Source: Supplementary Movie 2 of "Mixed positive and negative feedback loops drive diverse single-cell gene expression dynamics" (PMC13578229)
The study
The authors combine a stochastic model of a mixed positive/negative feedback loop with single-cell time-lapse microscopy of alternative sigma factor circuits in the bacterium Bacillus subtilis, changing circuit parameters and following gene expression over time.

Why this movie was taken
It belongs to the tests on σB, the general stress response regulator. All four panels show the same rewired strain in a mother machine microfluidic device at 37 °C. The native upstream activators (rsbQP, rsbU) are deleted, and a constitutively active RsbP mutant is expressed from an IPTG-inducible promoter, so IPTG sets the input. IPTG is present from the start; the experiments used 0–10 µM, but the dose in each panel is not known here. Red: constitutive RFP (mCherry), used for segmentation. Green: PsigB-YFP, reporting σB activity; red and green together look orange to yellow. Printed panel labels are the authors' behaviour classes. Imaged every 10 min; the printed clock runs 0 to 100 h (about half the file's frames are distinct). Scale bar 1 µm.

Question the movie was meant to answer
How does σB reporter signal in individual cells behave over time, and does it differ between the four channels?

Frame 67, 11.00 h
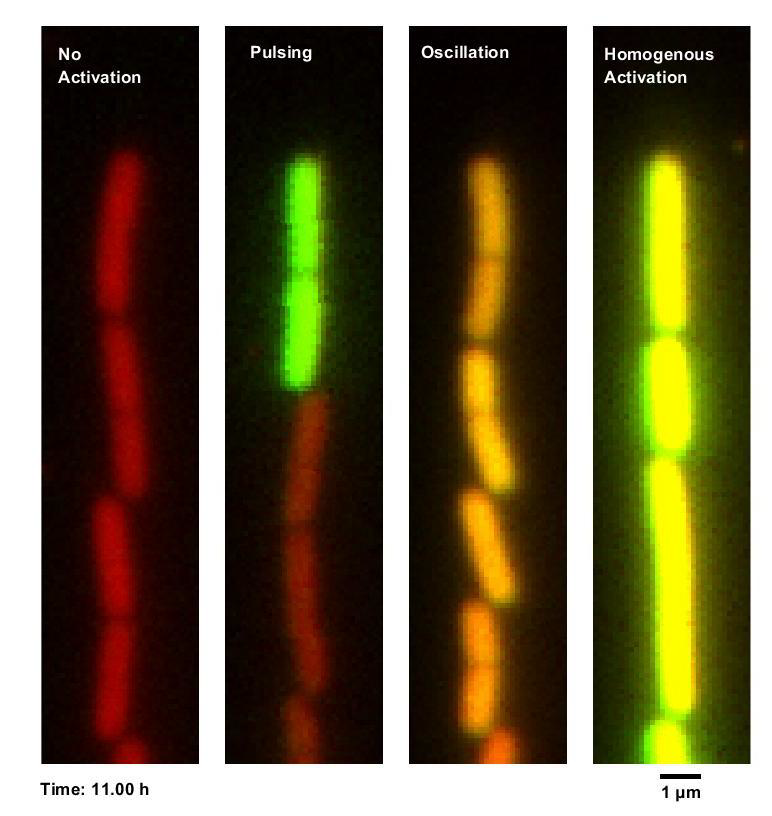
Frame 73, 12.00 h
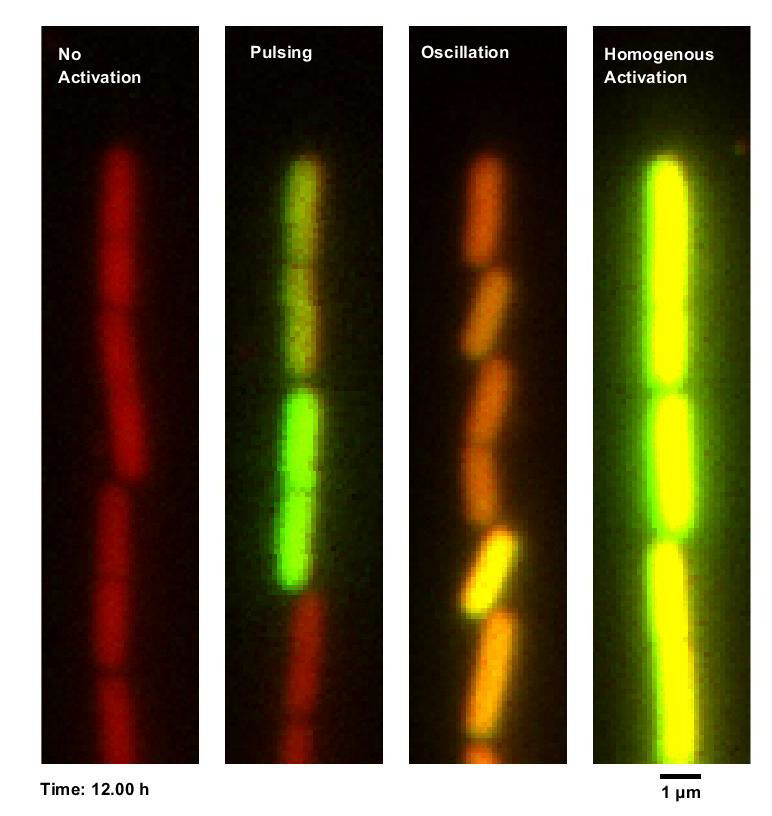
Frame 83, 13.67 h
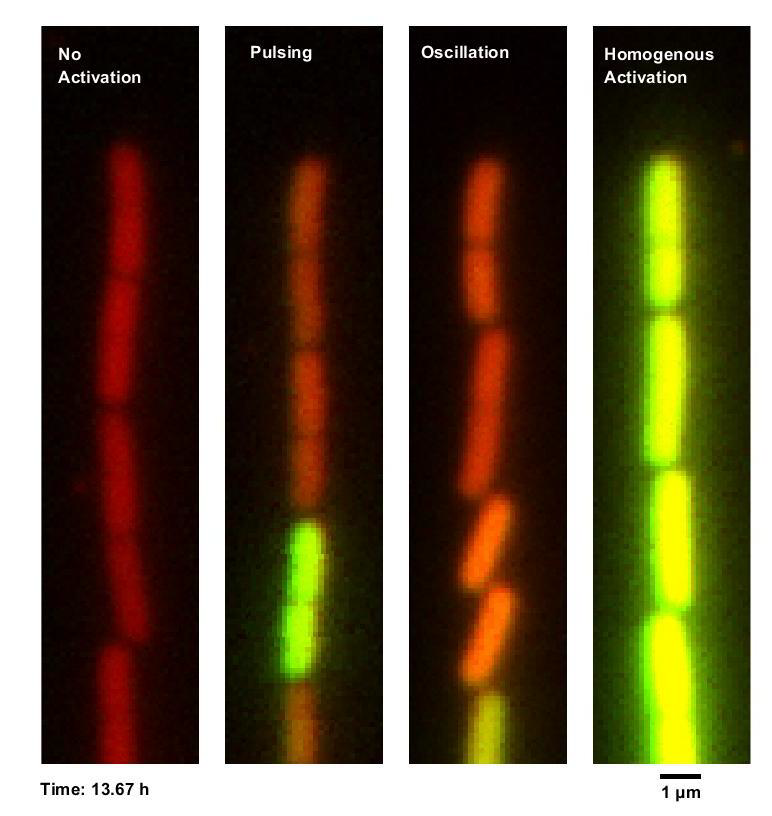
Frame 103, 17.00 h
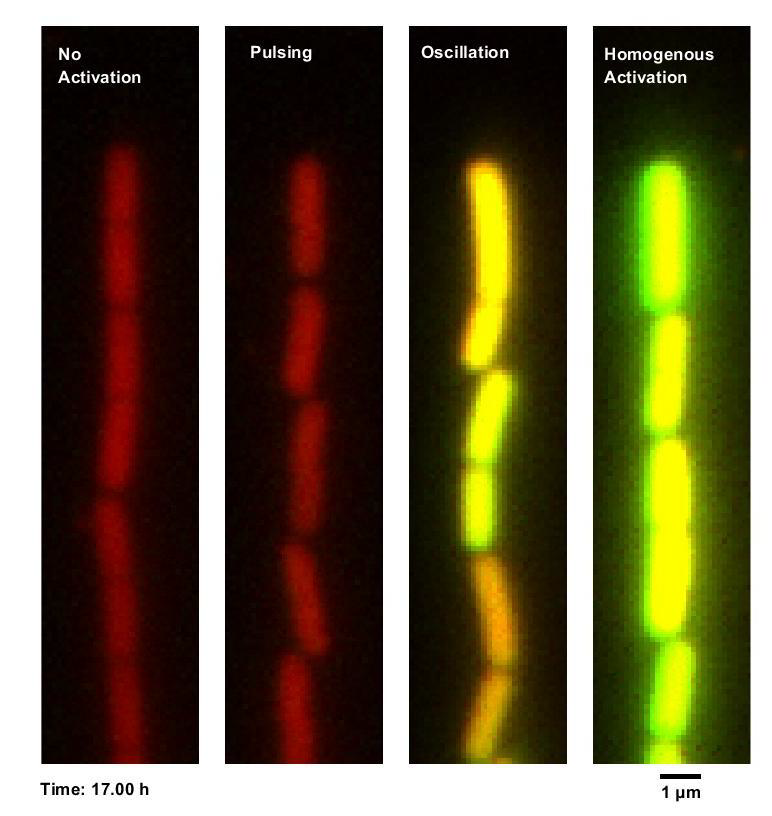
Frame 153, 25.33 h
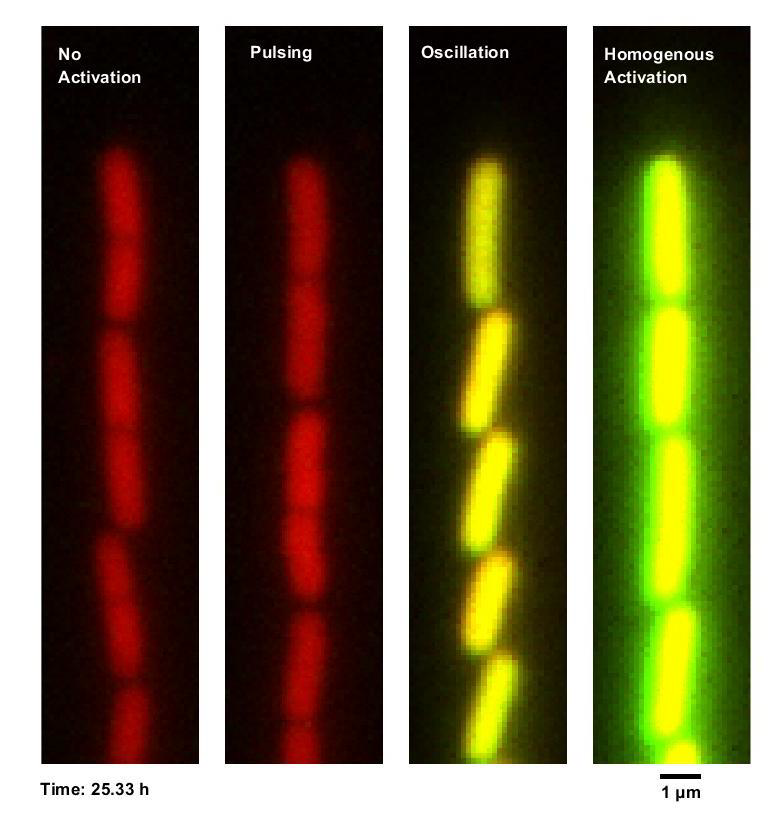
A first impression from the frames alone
Rare pulses cluster within one lineage, then give way to about a day of silence. Shown: after the first activation at 10-12.67 h, one descendant refires at 13.33 h and two other branches make smaller rises by 15 h. No clear new pulse then appears at sampled times until about 40 h. Memoryless firing would not favour such a cluster, although one cluster is weak evidence. Inference: cells may inherit raised RsbV, RsbW or σB that keeps them near the firing threshold, so a pulse temporarily makes relatives more excitable instead of refractory.

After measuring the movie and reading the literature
One burst of stress-gene pulses among related bacteria
In one channel of bacteria, a rare pulse of stress-gene activity was followed three to five hours later by three new rises among its descendants and then about a day of near silence, but a second pulse left only a faint echo, so this could still be chance or a drifting pulse rate rather than inherited readiness.

Limits first. Clustering rests on one channel and two pulses, and the test that would separate the explanations cannot be run here: the relatives that did not pulse had left the channel before the refires.

What is seen. At 4 µM IPTG the cells are almost dark for ten hours. At 10.0 h four neighbours at the closed end brighten together; two go on to a full pulse, two stall. The signal then halves every 0.99 h, matching the 1.0 h doubling: synthesis has stopped and growth dilutes the reporter. Against this fading background three new rises appear. One cell reignites at 13.0 h while its sister fades, and two pairs follow at 14.0-14.33 and 14.33-15.0 h. The closed-end cell does not refire. After a weak rise at 18 h nothing clear happens until 39.67 h. The observation is confirmed.

It does not repeat at full strength. The second pulse is smaller and begins in two cells, not four; only a faint echo in one pair follows, 5.3 h after onset.

Statistics are weak. Rises 2-6 h after the main pulses looked enriched (4 of 8; spacing-preserving p 0.035). Dropping one event that may be residue gives 3 of 7 (0.073), all faint rises 3 of 11 (0.103), and the cluster counted once 2 of 6 (0.112). The window was chosen afterwards.

Causes are untested. The first reader's priming by pulse products is not excluded; the stronger pulse having the stronger aftermath even fits it. I lean slightly to a shared input or state inherited by a subclone, because four neighbours rose before any had pulsed (kinship inferred from channel geometry). The delays fit the irregular intervals at 5 µM (median 4.8 h, range 3-8 h), a loose match. Low RFP preceded both pulses but also occurred twice without one. A pulse rate that falls with time, as the paper's 4 µM traces suggest, or chance, remain serious.

In print. The paper describes random, single excitable pulses and has no kin analysis by text search. Its supplementary traces already show runs of pulses in 1 of 5 example cells at 4 µM. Multi-generation pulses are known for RpoS in E. coli. What is left is one example of refiring among descendants while the closed-end cell is silent.

Next: in the existing 4 µM channels, follow all descendants, model the falling rate, and compare kin of pulsed cells with kin of cells that rose and stalled.

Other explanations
(a) Pulse-made priming (first reader's RsbV, RsbW or sigma-B), about 20%. For: refires follow the bigger pulse, and the smaller one left only an echo, which a dose effect would give; so the weak echo is not clear evidence against it. Against: four cells rose before the pulse; the closed-end cell, with the same inheritance, did not refire; RsbW should inhibit. (b) Chance, about 20%. Rises 2-6 h after main pulses: 4 of 8 gave uniform p=0.002 and spacing-preserving p=0.035, or 4 of 12 p=0.068. But the 43.67 h event may be residue of the pulse: without it 3 of 7 (uniform 0.014, shift 0.073), 3 of 11 with all faint rises (0.053, 0.103), and 2 of 6 if the cluster counts once (0.081, 0.112). Most of these are not significant; the window was post hoc and relatives are not independent. (c) Falling pulse rate, about 20%: SuppFig 40D shows pulses thinning with time at 4 uM in at least two of four replicates. With an assumed 30 h decline the same counts give p=0.038, 0.137 and 0.156. It explains early crowding and later silence, less well a 3 h cluster. (d) Display, focus or bleed artefact: rejected; single cells brighten beside dimming sisters and other panels do not follow. Halo does lift neighbours to 20-25 near 11 h.

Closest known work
Nearest: PMC13578229 (opened): same strain and movie; plots irregular and two-peaked pulses per cell; left as new only the refiring among descendants of one pulsed cell while the closed-end cell stays silent, seen once. PMC6297224 (opened by passages): E. coli RpoS pulses lasting several generations, tied to slow growth; different circuit. PMC10431680 (opened by passages): sigma-B model, upstream or core noise gives pulsing; no kin analysis in passages read. PMC5542698 (opened by passages): sigma-B lineages in microfluidics, a first response, then extremely infrequent, weaker pulses; native pathway. PMC7031267 (opened by passages): sigma-B pulsing in biofilms; no kin analysis found in passages returned. PMC4100694 (Locke 2011): not available to open, so kin data there are unchecked.

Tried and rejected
Automatic segmentation merged neighbours in some frames (for example frame 79), so refires were also read by eye in green. Dilution-corrected event detector checked on No-activation (0 events) and Oscillation (dense events). Synchrony with other panels at 10 and 40 h: not seen. RFP dip as predictor: 2 of 4 episodes. Clustering tests repeated without the doubtful event and with a falling rate: mostly not significant. My earlier arguments that the two pulses were similar, and that refires only in pulsed descendants favour priming, are withdrawn.

